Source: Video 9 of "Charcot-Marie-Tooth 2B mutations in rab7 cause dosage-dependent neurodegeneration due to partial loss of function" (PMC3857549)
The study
The authors express wild-type Rab7, four variants found in the neuropathy Charcot-Marie-Tooth 2B, and two classical reference mutants in fly motor and sensory neurons. They compare where these proteins go and how they affect neurons. Rab7 is a small GTPase involved in maturation of late endosomes.

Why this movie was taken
It is one of ten live recordings, pairing eye and photoreceptor-terminal views for five Rab7 variants. This one shows the eye in an intact pupal eye-brain complex (about 20-30% of pupal development), cultured in agarose. Green is Venus-tagged Rab7-T22N, the GDP-locked mutant classically called dominant negative; red is spin-RFP (spinster), a lysosomal marker. Single panel, both channels merged. Confocal 3D imaging with a resonant scanner and 63x glycerol lens; the methods give 30 s between time points and voxels of 0.096 × 0.096 × 0.5 µm. No clock or scale bar is visible in the two frames checked; total duration and whether frames are projections or single planes are not stated.

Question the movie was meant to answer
How is Venus-Rab7-T22N distributed in the cells of the eye, and how do its signal and the spin-RFP signal relate to each other over time?

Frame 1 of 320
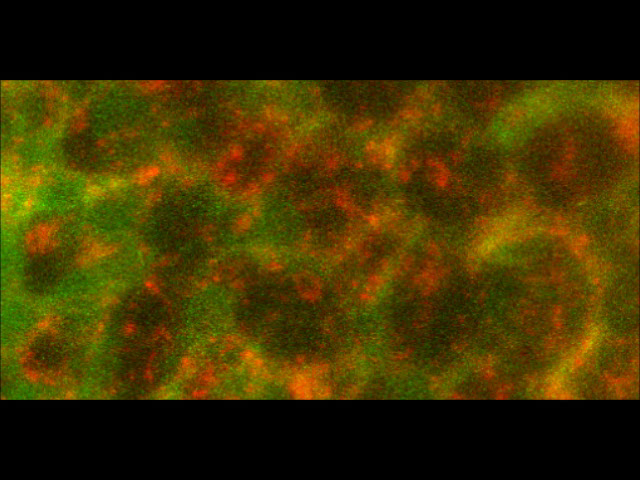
These are cells of the developing fly eye at 20-30% of pupal life, when photoreceptors and their supporting cells are still differentiating and membrane proteins are being turned over through endosomes. Normally, Rab7 cycles between a GDP-bound form, held soluble in the cytosol by GDI, and a GTP-bound form on late endosomes, where it recruits effectors for transport and fusion with lysosomes. T22N cannot adopt the GTP state stably, so it should stay largely off these membranes. Spin-RFP marks late endosomal and lysosomal membrane, so the pairing tests whether the mutant ever gathers on degradative compartments.

At the start, Venus-Rab7-T22N is mostly a diffuse haze through the cytoplasm, filling some cells more strongly than others and curving around rounded, Venus-poor areas. Some of these are probably nuclei, but several contain spin-RFP spots, so others may be low-expressing cells or have organelles at another depth. Spin-RFP, by contrast, sits in discrete spots and clusters, many without matching Venus enrichment. The signals overlap in curved cytoplasmic bands and some bright clusters, but blur or crowded cytoplasm could produce that without recruitment. This single frame fits a mainly cytosolic mutant alongside a formed lysosomal population; whether those organelles move or acquire Venus remains to be seen.

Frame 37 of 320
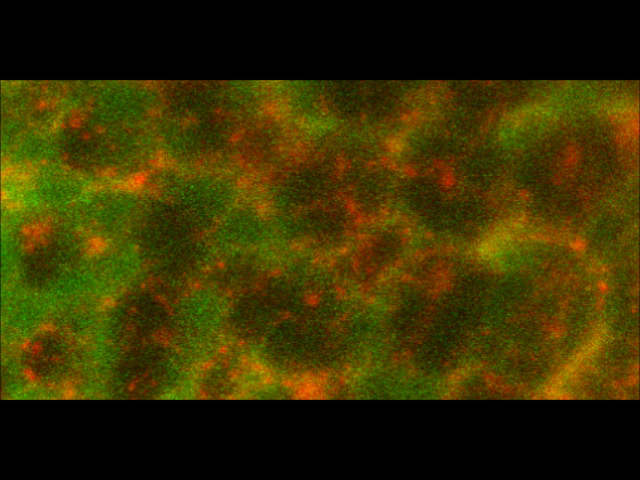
The spin-RFP compartments are being reshaped and repositioned inside cells that hold their places, while Venus-Rab7-T22N remains a cytosolic haze. In a Venus-poor cell near the middle, spin-RFP first outlines a small ring, probably the limiting membrane of an enlarged late endosome or lysosome, or several vesicles packed around a core. The ring is then replaced by a compact spot that persists. Fusion, membrane retrieval or rotation could do this, as could a shift in depth. Above it, a loose cluster gathers tightly, stretches out and largely disappears from view, consistent with lysosomes moving along microtubules or leaving the focal plane. Other clusters barely move, so mobility differs among organelles.

No Venus rim or punctum clearly accompanies the ring or the spot that follows. That strengthens the reading that GDP-locked Rab7 is not stably recruited to these membranes, although faint binding could be hidden by the haze. Overlap persists mainly in the crowded cytoplasmic bands, where it remains ambiguous.

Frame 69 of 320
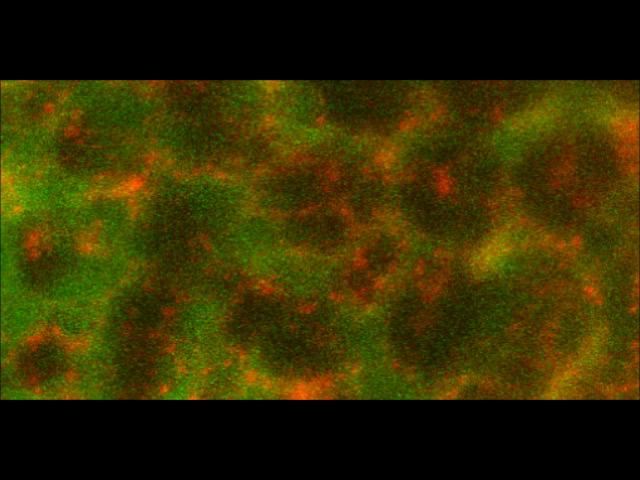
The spin-RFP compartments keep rearranging locally, while Venus-Rab7-T22N holds the same cytosolic pattern. Around a small, round Venus-poor area at the lower left, spin-RFP spots on one flank shift and fade as others collect into an arc along the upper edge. Lysosomes often cluster around nuclei through dynein-driven transport, so this may be a perinuclear pool being reshuffled, though a change in depth could also redistribute the spots. Above it, one cluster stays anchored while becoming patchier, and its neighbour repeatedly changes outline and ends looser and dimmer. Spots in the adjacent elongated dark cell reposition without crossing it, which looks more like short, confined movement than sustained transport.

The neighbouring clusters also help interpret the overlap. The one embedded in Venus-rich cytoplasm appears double-labelled, while the one bordering a Venus-poor area is mostly spin-RFP alone. Overlap therefore tracks the surrounding cytosol, favouring background over recruitment, though weak binding remains possible.

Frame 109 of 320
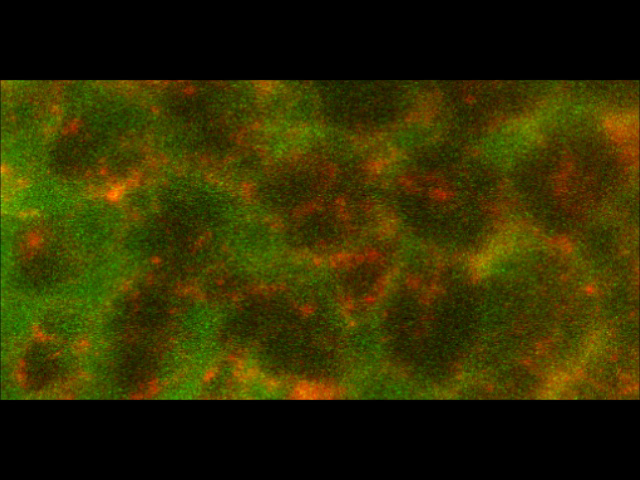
The lysosomal pool keeps turning over in position without visibly drawing Venus-Rab7-T22N with it. The apparently double-labelled cluster in Venus-rich cytoplasm loosens, fades and is gone by the end, while its neighbour beside the Venus-poor area persists and tightens. General spin-RFP bleaching therefore cannot explain the loss; dispersal or movement out of the focal plane probably does. It leaves smooth Venus haze with no residual punctum, which fits overlap from surrounding cytosol, although a weakly labelled organelle could have carried its Venus away.

Around the small lower-left Venus-poor area, the upper arc thins and spin-RFP gathers on the left flank, so that earlier arrangement was temporary. Near the centre, spots line the top and right side of another small Venus-poor area. In the Venus-poor cell above and to its right, the compact spot gives way to a short row, suggesting separate vesicles spreading out, though new ones could have entered focus. None gains a clear Venus rim.

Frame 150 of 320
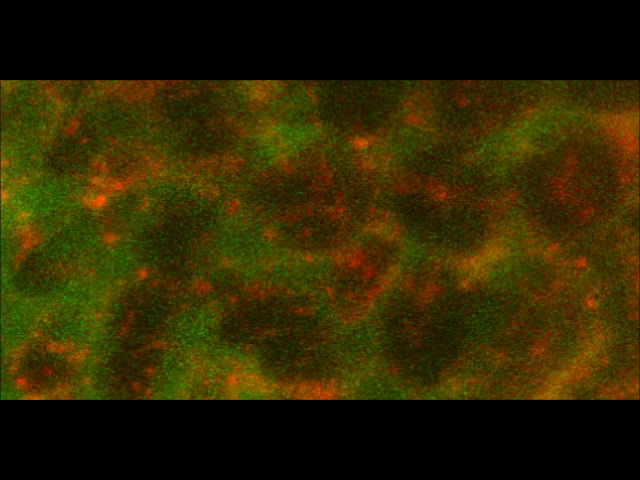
The lysosomal pool alternates between packing and spreading, while Venus-Rab7-T22N stays in the cytosol. A cluster beside the upper end of the elongated Venus-poor cell, separate from the one that tightened at the small Venus-poor area farther left, first packs into a compact clump. It then elongates and breaks into a looser chain, keeping one bright core in place. Below it, a faint streak in Venus-rich cytoplasm becomes a discrete spin-RFP spot. It may have left the cluster, but no continuous path links them, so arrival from another depth is equally possible. A nearby spot at the edge of the elongated Venus-poor cell barely moves throughout, perhaps because it is tethered or not engaged by motors.

Around the lower-left Venus-poor area, spin-RFP again lines the upper edge, so this pool shifts back and forth rather than settling on one side. In the small central area, peripheral spots give way to an irregular inner patch that is almost purely spin-RFP. Near the upper middle, one patch of cytoplasm now stands out as Venus-rich and smooth, at about 1.6 times the mean Venus signal, which fits soluble protein filling a cell body or process. The new spot in Venus-rich cytoplasm looks mixed, but no distinct Venus punctum stands out, which still favours cytosolic overlap over recruitment.

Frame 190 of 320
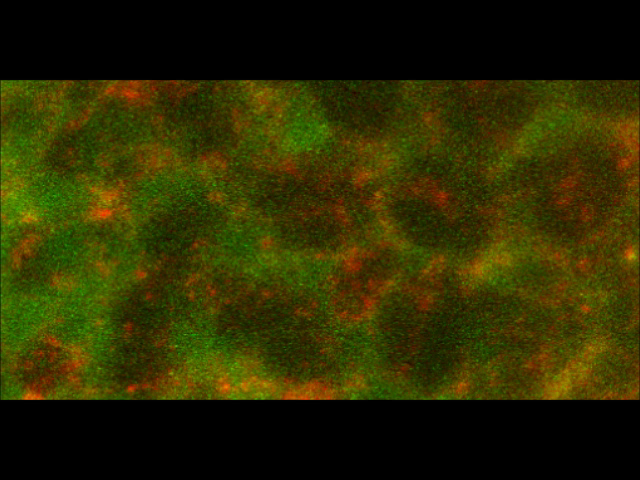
The lysosomal pool keeps moving between loose and compact arrangements, with Venus-Rab7-T22N still mainly cytosolic. The chain in the left of the field draws its outlying part in, leaving a hazy patch of spin-RFP around one persistent bright core. That core may be a large or tethered lysosome around which smaller ones gather and scatter. The discrete spot below it fades early and leaves only Venus haze, so it was either passing through or changing depth, while the spot at the edge of the elongated Venus-poor cell again stays put. Farther left, a compact group stretches into a streak along the border of a Venus-poor area. At the lower left, spin-RFP first lines the upper edge, then spreads across the area and toward its right flank.

One compact spot at the far right edge appears midway and remains, with Venus and spin-RFP both bright. It is the best candidate so far for mutant on an organelle, though autofluorescence could also do this.

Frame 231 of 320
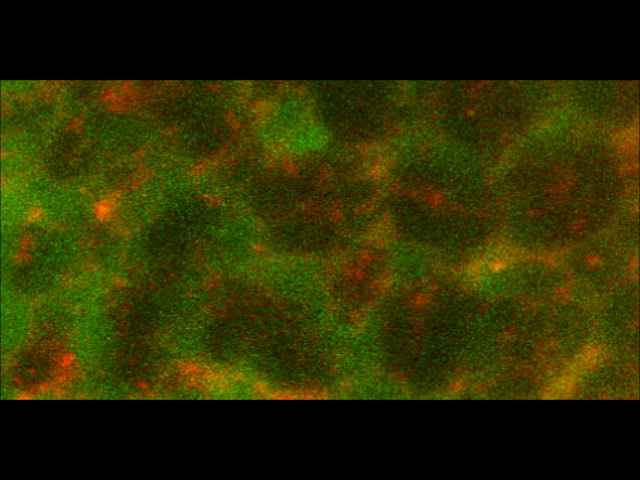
The lysosomal pool concentrates locally again, while Venus-Rab7-T22N keeps its cytosolic pattern. In the left cluster, the hazy spin-RFP surround thins and a compact bright core remains in place, consistent with a tethered organelle whose smaller neighbours have joined it, dispersed or left focus. The small spot at the edge of the elongated Venus-poor cell holds its position but dims by the end, so staying put does not guarantee that it stays in view. Around the lower-left Venus-poor area, spin-RFP outlines much of the border, then a bright clump appears on the right flank, another temporary perinuclear-like arrangement.

The double-labelled spot at the far right dims early, but a spot with both signals returns at the same place a few minutes later before fading again. It straddles the edge of the view, so it may be one organelle drifting in and out rather than losing the mutant. A spin-RFP spot beside it never gains Venus, so the two organelles differ. A new mixed spot emerges late in the Venus-rich band right of centre, and by the end Venus there is about a third above the adjacent cytoplasm. A lysosome in bright cytosol remains possible, because the band itself is narrow and Venus-rich.

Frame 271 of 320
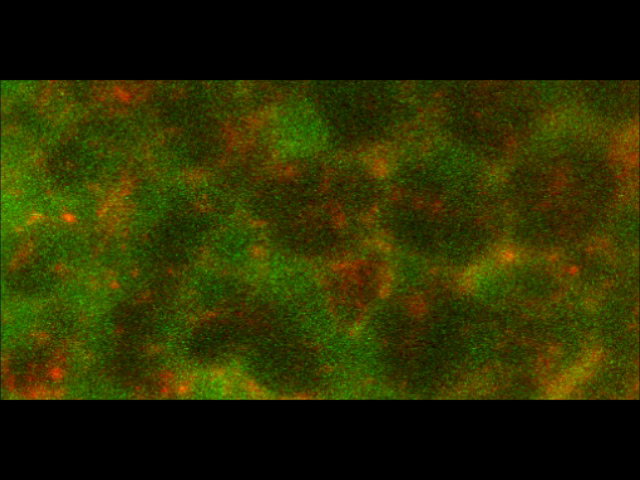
The lysosomal pool reorganizes around the organelle that had looked most firmly anchored, while Venus-Rab7-T22N stays cytosolic. The left cluster's bright core holds through the first part of the interval, then, between one recorded image and the next, gives way to a diffuse spin-RFP streak. In that same image, a compact spot appears a short distance to its left and stays there to the end. The core may have been released and carried there by a motor before stopping again, but no path is visible, so one organelle leaving focus as another enters is equally possible. My earlier reading of a tethered core therefore holds only for a limited period, if at all.

The new spot sits in Venus-rich cytoplasm yet is dominated by spin-RFP, without a distinct Venus rim, which argues against strong recruitment. The mixed spot right of centre behaves differently, with Venus about 30% above the adjacent cytoplasm in images several minutes apart. That makes it the longest-lived candidate so far for mutant on an organelle, though the Venus-rich band around it still leaves doubt. Around the lower-left Venus-poor area, the right-flank clump shrinks to a spot and fades, and spin-RFP ends mostly along the lower side.

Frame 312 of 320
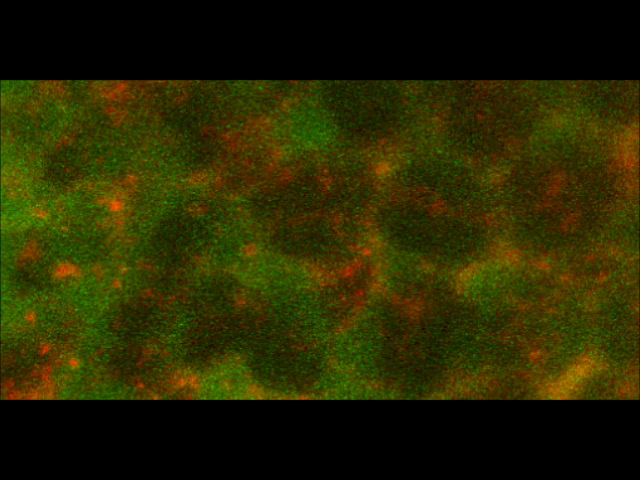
Lysosomes gather at a new site while a bright core reoccupies the old one, and Venus-Rab7-T22N remains mostly a cytosolic haze. The spot left of the old cluster disappears early as a bright clump reforms within the spin-RFP streak. A compact core shifts briefly leftward, then occupies the streak again to the end. This suggests a favoured docking site visited repeatedly, perhaps by different organelles, rather than permanent tethering.

Below it, a faint spin-RFP patch in Venus-rich cytoplasm condenses, enlarges into an irregular cluster and finally flattens. Clustering or fusion of vesicles could build it, as could a rise into focus. It stays dominated by spin-RFP, with no Venus rim despite the surrounding mutant protein, which again argues against strong recruitment.

A few small spots do carry both signals. At the lower left, spin-RFP spots become more separated, and one that moves slowly through neighbouring Venus-rich cytoplasm shows Venus about 25–40% above its surround in three successive images. In the last image it is still there but looks like spin-RFP alone. Brief binding that ends would look like this, and so would a Venus-rich structure leaving focus. Farther left, another small spot turns mixed for several images, then dims, and the mixed spot right of centre also fades late.

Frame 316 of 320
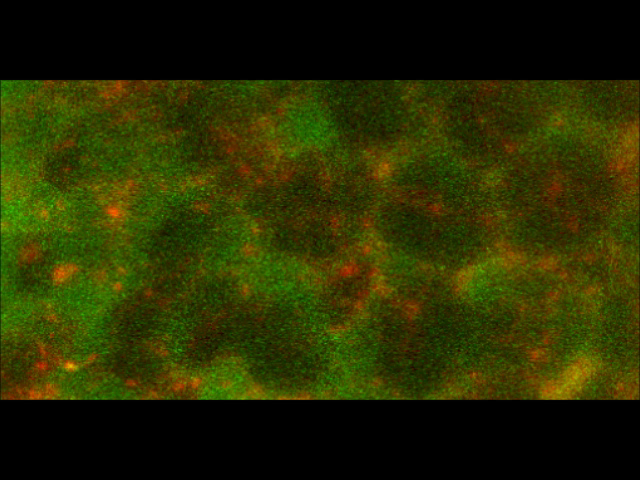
The lysosomal spot at the lower left again carries concentrated Venus-Rab7-T22N, the clearest candidate yet for the mutant on an organelle. It had shown excess Venus in three successive images, then looked like spin-RFP alone one image ago, nominally 30 s. Now both signals are bright there, and Venus stands about 60% above the surrounding cytoplasm, so cytosolic overlap alone no longer explains it. In mammalian cells, Rab7's exchange-factor complex binds T22N in preference to the active mutant (PMC7642327), so brief trapping on an endosome is possible. Cytosolic mutant taken up by autophagy, a separate Venus-rich structure passing by, or autofluorescence could look the same. The swings between images could be binding and release, or small changes in depth.

Neighbouring spin-RFP spots show no such gain, so any recruitment is exceptional. A short spin-RFP streak appears beside the mixed spot, perhaps a tubule or a moving lysosome, while a spot above it fades. Farther up, the irregular cluster tilts and compacts, and the bright core stays within its favoured site. Elsewhere, Venus remains cytosolic. This is the last recorded image, so whether the association lasts is unknown.

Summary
Rab7 normally reaches late endosomes when GTP-bound, whereas GDP-locked Rab7 should remain largely cytosolic. Each recorded image is repeated four or five times in the file, so the 320 frames hold about 71 time points, or 35 min at a nominal 30 s. Throughout, Venus-Rab7-T22N fills the cytoplasm unevenly and curves around Venus-poor areas, some probably nuclei. Spin-RFP marks separate spots and clusters that keep rearranging within cells that largely hold their places. By about 3 min, a small ring had given way to a compact spot. From 7 to 30 min, lysosomes around one lower-left Venus-poor area gathered on different sides in turn. A cluster at the left tightened, loosened by 16 min, and kept a bright core until it was lost near 27 min; a core reoccupied the site by 33 min. From 33 min, one lower-left spot carried both signals, lost Venus for one image, and was brightest in both in the last. Shifts in depth could explain some appearances and losses. Mean spin-RFP signal falls steadily by about a third, which bleaching probably explains.

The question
Venus-Rab7-T22N is mainly diffuse in the cytosol, at different levels in different cells or regions, and most spin-RFP spots move, cluster or vanish without matching Venus enrichment (frames 1, 69, 190 and 271). On average, Venus at spin-RFP spots is only about 3% above its surround. In the study's wild-type and Q67L eye recordings, Venus instead marks bright rings and puncta, and the same measure gives about 15% and 18%. The mutant therefore looks far less membrane-associated, although expression and imaging settings may differ. Overlap occurs mostly where lysosomes lie in Venus-rich cytoplasm and in the curved bands, where crowding or blur could produce it. Exceptions are a double-bright spot at the far right edge (frame 190), one right of centre that lasted roughly 8 min (frames 231 and 271), and one at the lower left (frame 316). These leave rare or brief association possible. Merged channels, noise and uncertain depth prevent excluding weak binding.

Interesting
1. Rare spots concentrate both signals (frames 190, 231 and 316), with Venus about 30–60% above its surround. Bleed-through is unlikely, since brighter spin-RFP spots do not in general show more Venus. GDP-locked Rab7 may be trapped by its exchange factor, which binds T22N in mammalian cells (PMC7642327), or cytosolic mutant may have entered autophagosomes. Confidence is low, since autofluorescence remains possible. Imaging unlabelled eyes, then adding an Atg8 marker or depleting Mon1–Ccz1, would separate these.

2. Lysosomes revisit one site at the left (frames 69, 190 and 316), suggesting local docking or a microtubule hub. Recurrence is moderately certain, but identity and docking are not. Tracking photoconverted lysosomes in full volumes with labelled microtubules, with and without dynein inhibition, would test this.

3. A smooth, Venus-rich, spin-RFP-poor patch near the upper middle is faint at the start, distinct between frames 109 and 150 (about 12 to 16 min), and lasts to the end. It could be a process or cell body moving into view, or cytoplasm that excludes lysosomes. The patch is fairly certain, its cause is not. A membrane marker and a nuclear marker imaged in three dimensions would identify it, and free fluorescent protein would show whether it is specific to Rab7.

